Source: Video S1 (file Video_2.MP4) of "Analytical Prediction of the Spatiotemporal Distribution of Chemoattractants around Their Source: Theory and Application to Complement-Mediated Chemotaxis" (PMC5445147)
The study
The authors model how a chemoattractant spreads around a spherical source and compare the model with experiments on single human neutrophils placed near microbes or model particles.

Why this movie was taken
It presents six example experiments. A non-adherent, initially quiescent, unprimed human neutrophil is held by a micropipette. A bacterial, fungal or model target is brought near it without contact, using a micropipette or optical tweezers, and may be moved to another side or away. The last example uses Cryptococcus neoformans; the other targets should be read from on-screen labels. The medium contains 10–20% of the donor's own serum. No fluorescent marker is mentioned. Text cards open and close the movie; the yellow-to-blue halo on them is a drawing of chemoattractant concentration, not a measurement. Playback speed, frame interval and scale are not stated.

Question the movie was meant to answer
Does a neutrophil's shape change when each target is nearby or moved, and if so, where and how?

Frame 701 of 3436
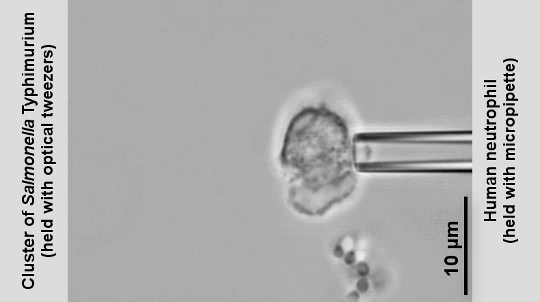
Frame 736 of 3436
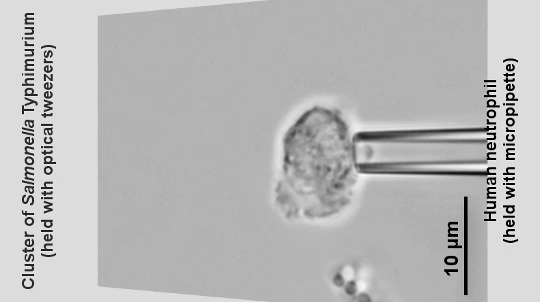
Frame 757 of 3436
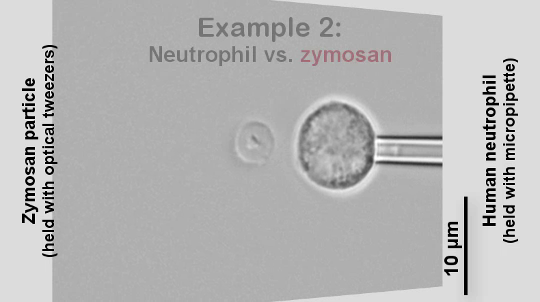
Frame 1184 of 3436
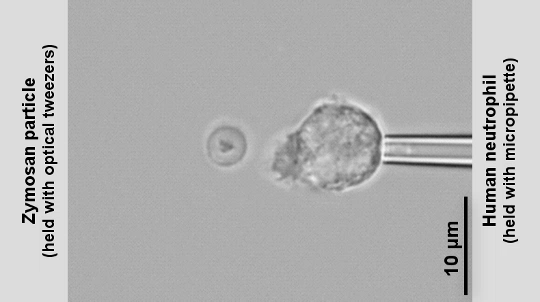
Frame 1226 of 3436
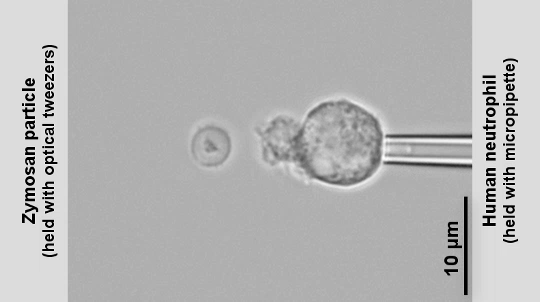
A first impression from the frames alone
Fully extended fronts keep pointing away from a source that is already on the other side. Seen: at 684 the Salmonella cell is stretched away from the bacteria; at 977 the zymosan cell has a necked lobe opposite the particle; at 1074 another lobe is still extended although the particle has moved to the far side with a gap of roughly 14 µm by the scale bar; at 2050 the Coccidioides lobe points away from the fungus. Established: a protein the size of C5a diffuses over such distances within seconds. Inference: if real time between these frames is longer than that, the old front is held by its actin network or by local feedback rather than by remaining C5a. The lobes appear long and necked rather than shrinking, so they may be actively maintained for a time.

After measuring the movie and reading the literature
Old neutrophil fronts briefly outlast their moved target
When a microbe was carried away from a held human neutrophil, the old protrusion was still at or near full length when the microbe had reached its new place in 6 of 8 moves, and then always collapsed, roughly as the authors describe.

A neutrophil held in a pipette pushes a lobe toward a nearby microbe. If the microbe is carried to the other side, does the old lobe shrink at once? The first reader saw four lobes pointing the wrong way. All four are there, but they differ: at 684 the Salmonella lobe is already shortening, at 977 the zymosan lobe is on a plateau, at 1074 the particle is in transit, and at 2050 the Coccidioides lobe is still growing.

The evidence against a striking reading comes first. The tests that would separate actin, feedback and remaining C5a cannot be run: the movie has no clock, no molecular signal and no inhibitor. Testing retraction onset directly, the hold ended a median of only 6 frames after the target arrived. Two of eight moves showed no hold; in one of these the lobe was shrinking before the target left. Growth beyond noise followed departure in three of eight moves, one with the bacteria out of view, and was clear after arrival in one.

What remains is modest. In 6 of 8 moves, and in all five responding cells, the old lobe was still within 0.25 µm of its peak when the target was first seen at its new place; all eight then collapsed. Tip noise in a non-responding cell was about 0.1 µm. So the old front briefly outlasts the departure of the target, but it is neither locked nor maintained for long.

In real time this is uncertain. The laboratory's 1-2 min for losing an old pseudopod gives a hold of about 8-17 s after arrival, but published retraction speeds would imply quite different clocks for different moves. The paper says that retraction starts within seconds, and this agrees. C5a also does not simply vanish: with a decay length of 109 µm, an old tip 12-28 µm from the moved target keeps 0.13-0.6 of its former level. That weakens the argument that only the cell could be holding the front.

Figures 1, 2 and 6 and the video legends neither plot nor measure the hold. The same group had already traced pseudopod tips across target relocation, and old fronts lose Cdc42 slowly in HL-60 cells. What is left as new is a count, in movie frames, of a short delay that the source describes in words. Time-stamped originals with abrupt removal and a fast receptor block would decide the cause.

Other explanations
1. Remaining or newly supplied C5a (about 35 % as a contributor). For: with a decay length of 109 µm the steady cloud is nearly 1/r; an old tip 12-28 µm from the moved target keeps 0.13-0.6 of its former level, so the cue falls and reverses but does not vanish. Against: the lobes collapse anyway. In the removal case the particle is still at the view edge, roughly 23 µm away by eye, so it is not cue-free either.
2. The lag is only time in transit plus sampling (about 40 % as a contributor). For: hold end is only 0-6 frames after arrival in 5 of 7 moves. Against: Coccidioides-up still grows after arrival, and the removal case holds 12 frames.
3. Retraction begins in thickness or contents before length. For: the body flows into the Salmonella lobe. Against: projected area is steady or rising in Coccidioides 2047-2059 and beta-glucan 2569-2587.
4. Segmentation, drift or focus artefact (<5 %): control SD about 0.1 µm.
5. Edited or unequal playback: cannot be excluded; the spread of implied clocks (1.7-9.9 s per frame) fits unequal playback or cell variation.

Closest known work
PMC3551912 (opened, nearest): same laboratory and assay; pseudopod tips traced across zymosan relocation, post-move trace '(mainly retracting)', extension 27 and retraction 32 nm/s. Same: the experiment and the tip-tracking idea. Left as new: only the hold before retraction, counted in frames over 8 moves and several targets.
PMC4466529 (opened): old pseudopod retracted within 1-2 min of moving Coccidioides; similar videos at about 90x. Lag not separated in the passages read.
PMC4125291 (opened): pseudopods respond quickly to relocation of Salmonella; no kinetics in the passages read.
PMC8595366 (opened): in reversing HL-60 cells, Cdc42 falls at the old front with a much slower onset than it rises at the stimulated rear. Differs: cell line, channels, optogenetic input.
PMC10553818 and PMC3897492: abstracts only.

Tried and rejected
A lag of 34-69 s and a conflict with the paper, from the >0.5 µm threshold: rejected, because that threshold includes retraction; the onset test gives a shorter time compatible with 'within seconds'. Vertical extent as lobe length: confounded by swing. Clock from published speeds: inconsistent between moves. Continued growth as a general feature: rejected, 3 of 8 with one out of view, 1 of 8 after arrival. Locked or long-maintained fronts: rejected, 8 of 8 collapse. Other movies: simulations. Searches found no direct measurement of front-retraction lag after C5a withdrawal.

